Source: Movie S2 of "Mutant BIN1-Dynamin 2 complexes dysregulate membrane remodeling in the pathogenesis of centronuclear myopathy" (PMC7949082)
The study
The authors overexpress human BIN1, a membrane-curving BAR domain protein, in cultured mouse C2C12 myoblasts. This is already known to induce membranous tubule-like structures, used here as a model of muscle T-tubules. They ask what dynamin 2, a large GTPase known for membrane fission, does in this system, and what disease mutations in either protein change.

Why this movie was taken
It is the co-expression condition, with wild-type BIN1-GFP and dynamin 2-RFP in the same cells; a companion movie (Movie S1) shows BIN1-GFP alone. Living cells at 37 °C were imaged on a spinning disc confocal microscope with a 100x objective, three optical sections every 15 s. The file is a single greyscale panel; the supplement describes it as BIN1-GFP, so brightness reports BIN1, and dynamin 2-RFP is not shown as a separate colour. The printed clock runs from 00:00 to 30:00, read as min:s from the 15 s interval. No scale bar is visible.

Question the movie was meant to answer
How do the BIN1-GFP-labelled structures behave over time when dynamin 2 is also expressed?

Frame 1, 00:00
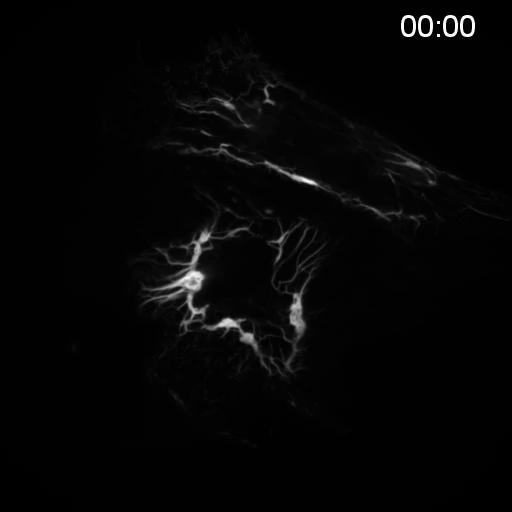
These myoblasts have built an extensive membrane network coated with BIN1, the starting state against which any dynamin 2 effect must be judged. BIN1 dimers bind negatively charged membrane lipids through their curved N-BAR domain and, crowded together, bend the membrane into tubules; in muscle this helps form T-tubules, the plasma membrane invaginations that carry excitation into the fibre. BIN1's SH3 domain can also recruit dynamin 2 through its proline-rich tail. Dynamin assembles as a helix around membrane necks and, by hydrolysing GTP, constricts and can cut them. The movie therefore tests whether added dynamin 2 fragments, remodels or stabilises these tubules.

Two cells seem to be in view. In one, thick BIN1-rich hubs ring an unlabelled interior, probably the nucleus, and send thin, branching tubules outward toward the periphery. One hub has a dim core, so BIN1 may coat a wider membrane compartment or a tight tangle of tubules there. The neighbouring, elongated cell carries long tubules and a bright axial bundle, which runs parallel to its long axis but along the margin facing the first cell, where the faint BIN1 haze of its cytoplasm ends; cortical cytoskeleton may guide it. Most tubules are long and continuous, so dynamin 2 co-expression has not abolished the network. Dynamin itself is not visible, and one frame cannot reveal fission, growth or turnover.

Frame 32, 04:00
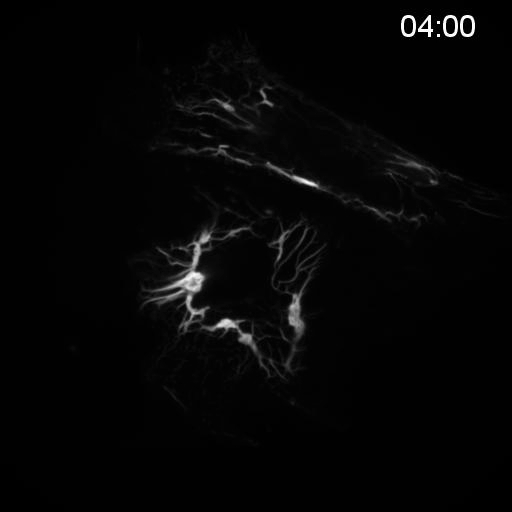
The BIN1-coated network holds its architecture over these four minutes, while its thin branches flex and reposition. In the cell with the perinuclear ring, the hubs and the tubules between them keep their connections, and the hub with the dim core persists, making a brief fluctuation unlikely. In the elongated cell, the axial bundle stays in place while a short branched tubule tilts and bends gradually. Such movement probably comes from cytoskeletal forces on flexible membrane, though small focus shifts could contribute to changes in the faintest tubules.

No clear wave of cutting or fragmentation follows from dynamin 2 co-expression so far. A crowded BIN1 scaffold may resist constriction or restrain dynamin's fission activity; alternatively, dynamin may be sparse on these membranes, or cuts may be rare or too small to resolve. A stable tubule shape also does not mean its BIN1 molecules are static: they could exchange without altering it. Whether dynamin makes the tubules more stable requires comparison with BIN1 alone.

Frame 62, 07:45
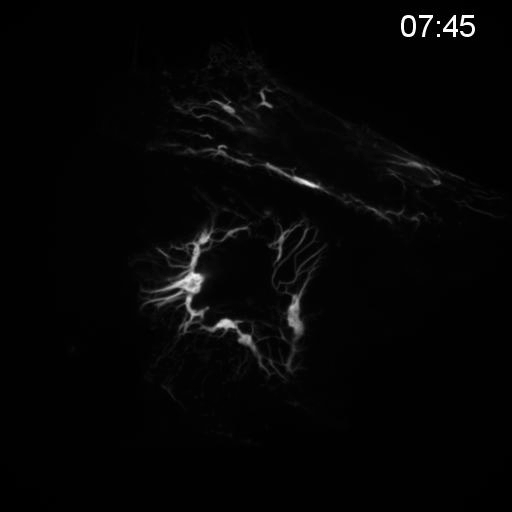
The BIN1-coated network keeps its layout for nearly four more minutes, so any remodelling at this scale is slow and local. Around the presumed nucleus, the hubs, the connections between them and the looping tubules on the far side all persist. In the elongated cell, the axial bundle and the short forked tubule hold their positions, while a short side branch on the long axial tubule curls slightly. That suggests flexible membrane anchored at its base, probably jostled by the cytoskeleton, rather than a network being rebuilt.

In reconstituted systems, dynamin given GTP can cut exposed membrane tubes within seconds to minutes. The absence of obvious breakup here therefore argues against frequent, unopposed fission along these tubules, although rare cuts or rapid resealing would escape notice. Some of the faintest tubules dim without retracting or fragmenting, so bleaching or a focus change is a likelier cause than BIN1 loss.

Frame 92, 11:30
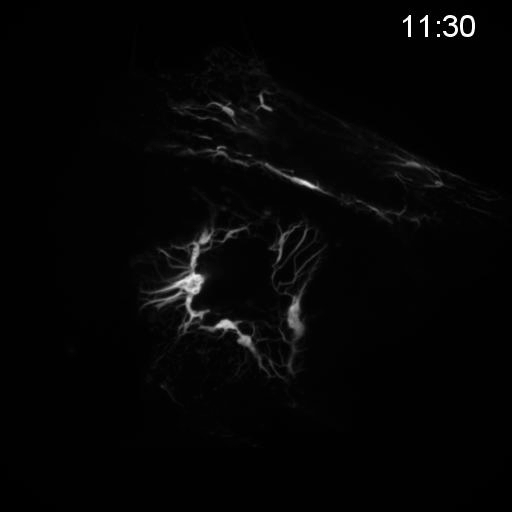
The BIN1-coated network again keeps its overall layout, with movement confined to fine tubules that bend while staying attached. Beside the lower hubs of the ring-shaped cell, a thin tubule bows into a clearer arc over several minutes. In the elongated cell, a short wavy tubule straightens, while the small fork keeps its shape. Gradual bending without separation fits slack, tethered membrane moved by cytoskeletal forces or cytoplasmic flow better than cutting, which should leave free ends or detached pieces.

The thick hubs barely move, perhaps because many tubules join and anchor them. The dim-cored hub now seems to hold several small dark pockets, favouring bundled tubules or clustered membrane compartments over one simple cavity, although a slight focus change could also reveal them. After more than eleven minutes, any dynamin 2 present has not caused visible network-wide fragmentation; these frames cannot tell whether it is inactive, restrained by BIN1 or stabilising the tubules.

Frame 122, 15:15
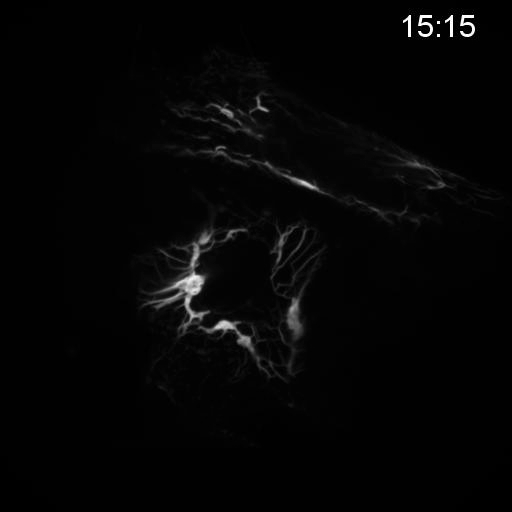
The BIN1-coated network passes the halfway point still largely intact, and its changes remain local bends in attached tubules. Above the presumed nucleus, a short side tubule gradually flattens from a slanted course into a shallow arc, while on the far side the looping tubules shift slightly and keep their general arrangement. The hubs and their connections persist, as expected if many joined tubules anchor them, although the far-side hub dims and blurs.

In the elongated cell, the fork's third and thinnest arm becomes clearer and reaches toward a faint neighbouring tubule, so it is extending or swinging into the imaged sections rather than being trimmed. The axial bundle dims by about a tenth over this interval while the dim-cored hub in the neighbouring cell does not, so uniform bleaching is unlikely to be the whole cause; the bundle may be tilting out of focus or its tubules spreading apart. It stays continuous, giving no sign of severing.

Fifteen minutes without network-wide breakup makes slow, cumulative fragmentation less likely too, although matched cuts and fusions could still preserve this layout.

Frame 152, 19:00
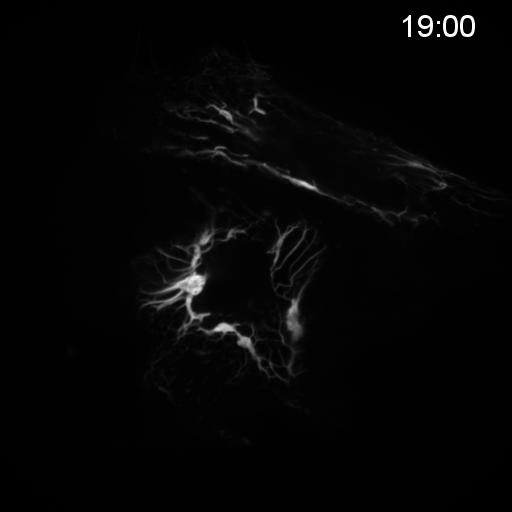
The BIN1-coated network remains connected, with its tubules still moving at their edges rather than breaking up. Above the presumed nucleus, the side tubule that had settled into a shallow arc becomes more kinked, and its outer end dims. It could be buckling as its attachments shift or tipping out of the imaged sections; no separated piece appears, so this is not clear evidence of a cut. Across the nucleus, a short spur on the looping tubules becomes more distinct, by slight extension or by swinging into view.

The dim-cored hub stays anchored, but its pockets become less distinct and its nuclear-facing edge more angular, as if packed tubules or compartments inside were slowly rearranging. In the elongated cell, the fork drifts slightly with its three arms joined. The axial bundle stays bright and continuous, so the dimming noted at 15:15 does not look like progressive loss of BIN1 or loosening of the bundle.

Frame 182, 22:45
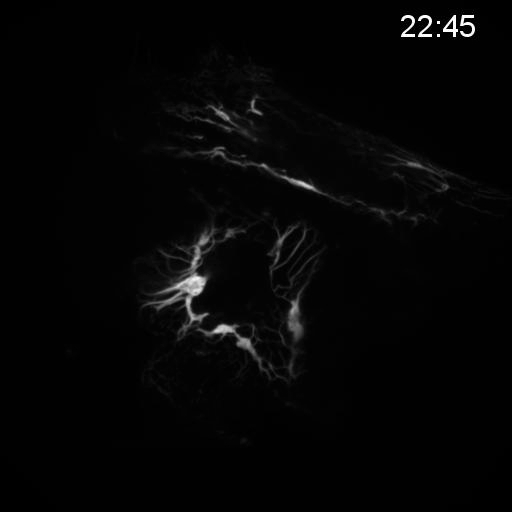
The BIN1-coated network still holds together, but one of its fine branches shows how abruptly force can act on it. In the elongated cell, the long arm of the small fork buckles within a single 15 s step, between 21:15 and 21:30, then largely straightens over the next minute without parting from the junction. So quick a kink in an attached arm suggests a sudden push, or a release of tension, from the cytoskeleton. The thin third arm shortens and its tip dims, but its base stays joined, so retraction or tilting explains it better than a dynamin-driven cut, which should leave a gap or a detached piece. Near the far end of the axial tubule, a faint arc that had nearly faded from view becomes clearer again and runs to a short branch, more likely an existing link returning to focus than a new contact.

Above the presumed nucleus, the kinked side tubule gathers into a compact node with thin strands, one reaching toward the far side. The outer end that dimmed earlier was therefore more likely shifting than being severed. The hubs and the axial bundle barely change, again suggesting that heavily joined or bundled membrane resists remodelling.

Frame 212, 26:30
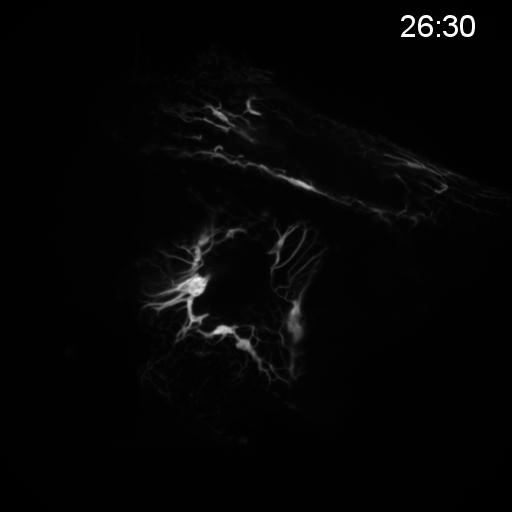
The BIN1-coated network keeps its trunks and hubs, while its short branches bend and its finest strands thin. In the elongated cell, the fork's long arm curves over at its tip, so its two bright arms form a hook. Its third arm is not lost: it dims and narrows but still runs from the junction to a faint tubule beside it. Such thinning without a gap suggests membrane stretched between two moving attachments, or an arm tilting out of the imaged sections, rather than a completed dynamin cut. A side branch on the axial tubule curls into a tight hook while still attached, as slack membrane might when the force holding it out relaxes.

Above the presumed nucleus, the compact node draws out into a short, smooth arc, and the strand toward the far side dims but remains faintly traceable, so the node was a passing fold rather than a lasting junction. Across the nucleus, the thin strand at the nuclear-facing edge of the looping tubules also weakens while its brighter neighbours dim less. Near the far end of the axial tubule, the faint arc persists, consistent with a lasting link. Long tubules still show no progressive fragmentation.

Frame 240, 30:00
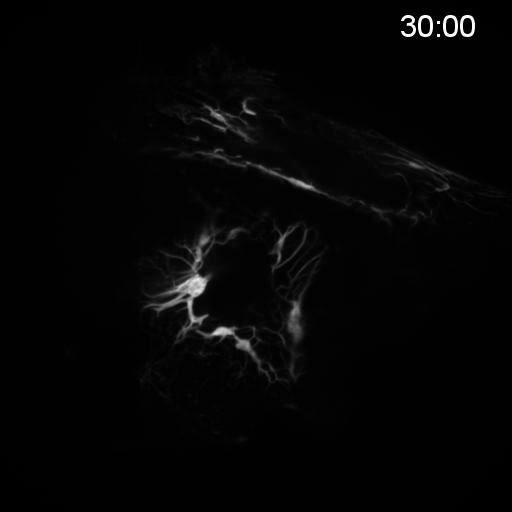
The BIN1-coated network ends the half hour with its hubs and long tubules in place, and only its fine branches are still changing shape. Above the presumed nucleus, the short arc kinks near 29:00 and smooths again by 30:00, a reversible bend with no detached piece. Across the nucleus, the thin strand edging the looping tubules fades further, while near the lower hubs a small closed loop stays distinct. Such opposite changes argue against a general loss of BIN1.

In the elongated cell, the fork drifts on with its hooked shape, and its thin third arm still bridges to a neighbouring tubule. The curled side branch on the axial tubule flattens but stays attached, so its tight curl was also reversible.

Co-expressed dynamin 2 therefore has not dismantled this network within thirty minutes; occasional cuts remain possible. The companion BIN1-alone cell behaves differently: its tubules are shorter, keep appearing and shortening, and one long tubule there splits within 15 s and its new ends draw apart. The contrast supports stabilisation by dynamin 2, although one recording per condition, different BIN1 levels and an unseen dynamin signal leave the cause unproven.

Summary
BIN1 dimers bind acidic membrane lipids and, when crowded, bend the membrane into tubules. Their SH3 domains can recruit dynamin 2, a GTPase that can constrict and cut membrane necks. At 00:00 one myoblast already carries BIN1-rich hubs around a presumed nucleus, joined by branching tubules; its elongated neighbour carries long tubules and a bright axial bundle along the margin facing the first cell. This layout persists to 30:00 while fine tubules bend and shift at a fairly steady pace, probably under cytoskeletal force. The tubule above the presumed nucleus kinks, gathers into a node by 22:45 and reopens into an arc by 26:30. In the elongated cell, the long arm of a fork buckles within 15 s at about 21:30 and recovers; its thinnest arm first reaches toward a neighbouring tubule, then dims, but is still attached at 30:00. A thin strand edging the looping tubules fades gradually from 15:15 to less than half its brightness. The axial bundle and the far-side hub lose about a third of their signal while the dim-cored hub loses only a few per cent, so focus or local rearrangement must add to any bleaching. Heavily joined or bundled membrane thus appears to resist remodelling, while thin branches stay flexible.

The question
With dynamin 2 co-expressed, the BIN1-labelled structures last for thirty minutes as a connected network whose fine tubules bend and drift. The frames at 00:00, 07:45, 15:15, 22:45 and 30:00 show the same hubs, axial bundle and many long tubules, with no progressive fragmentation. Movie S1, with BIN1 alone, looks very different: short, scattered tubules appear, lengthen and shorten, and at about 05:00 to 05:15 one long tubule there splits and its ends draw apart. After 3:45, about half of the brightest BIN1-labelled area in S1 still overlaps its earlier position, against roughly 70% in the elongated cell and 85% in the ring cell here; image noise lowers the S1 figure somewhat. The pair of movies therefore suggests that dynamin 2 stabilises BIN1 tubules. A review by members of the same group states this, and that BIN1 inhibits dynamin 2's GTPase (PMC9181712); endophilin, a related BAR protein, blocks dynamin fission when co-assembled with it (PMC5663480). One recording per condition, differing BIN1 brightness and network density, and no visible dynamin signal mean these movies alone do not prove the cause. The fading strands still permit occasional fission.

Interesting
The dim-cored hub changes from a ring-like body at 00:00 to one with several pockets at 11:30 to 15:15, then to a fuller, angular mass by 30:00. It may hold rearranging tubules or membrane compartments. I am moderately sure its appearance changes, but unsure of its structure; correlative electron tomography and an extracellular dye could show its lumen and any link to the surface.

Small closed loops form beside the lower hubs: a larger one is clear by 11:30, a second, smaller one by 19:00, and both persist to 30:00. They could mean that tubules fuse or branch into a mesh, but overlap is possible. Confidence is low to moderate; super-resolution volumes and photoactivation of a membrane marker would test continuity.

The fork drifts toward one end of the elongated cell, about twice as far sideways as the bright tubule body beside it. Meanwhile that body and a hooked tubule at the cell's other end move apart by about a tenth of their separation. The cell may be spreading or stretching its network, with motors or actin flow pulling the fork further. The movement is clear, the cause a guess; labelling microtubules and actin, then depolymerising each, would separate these.

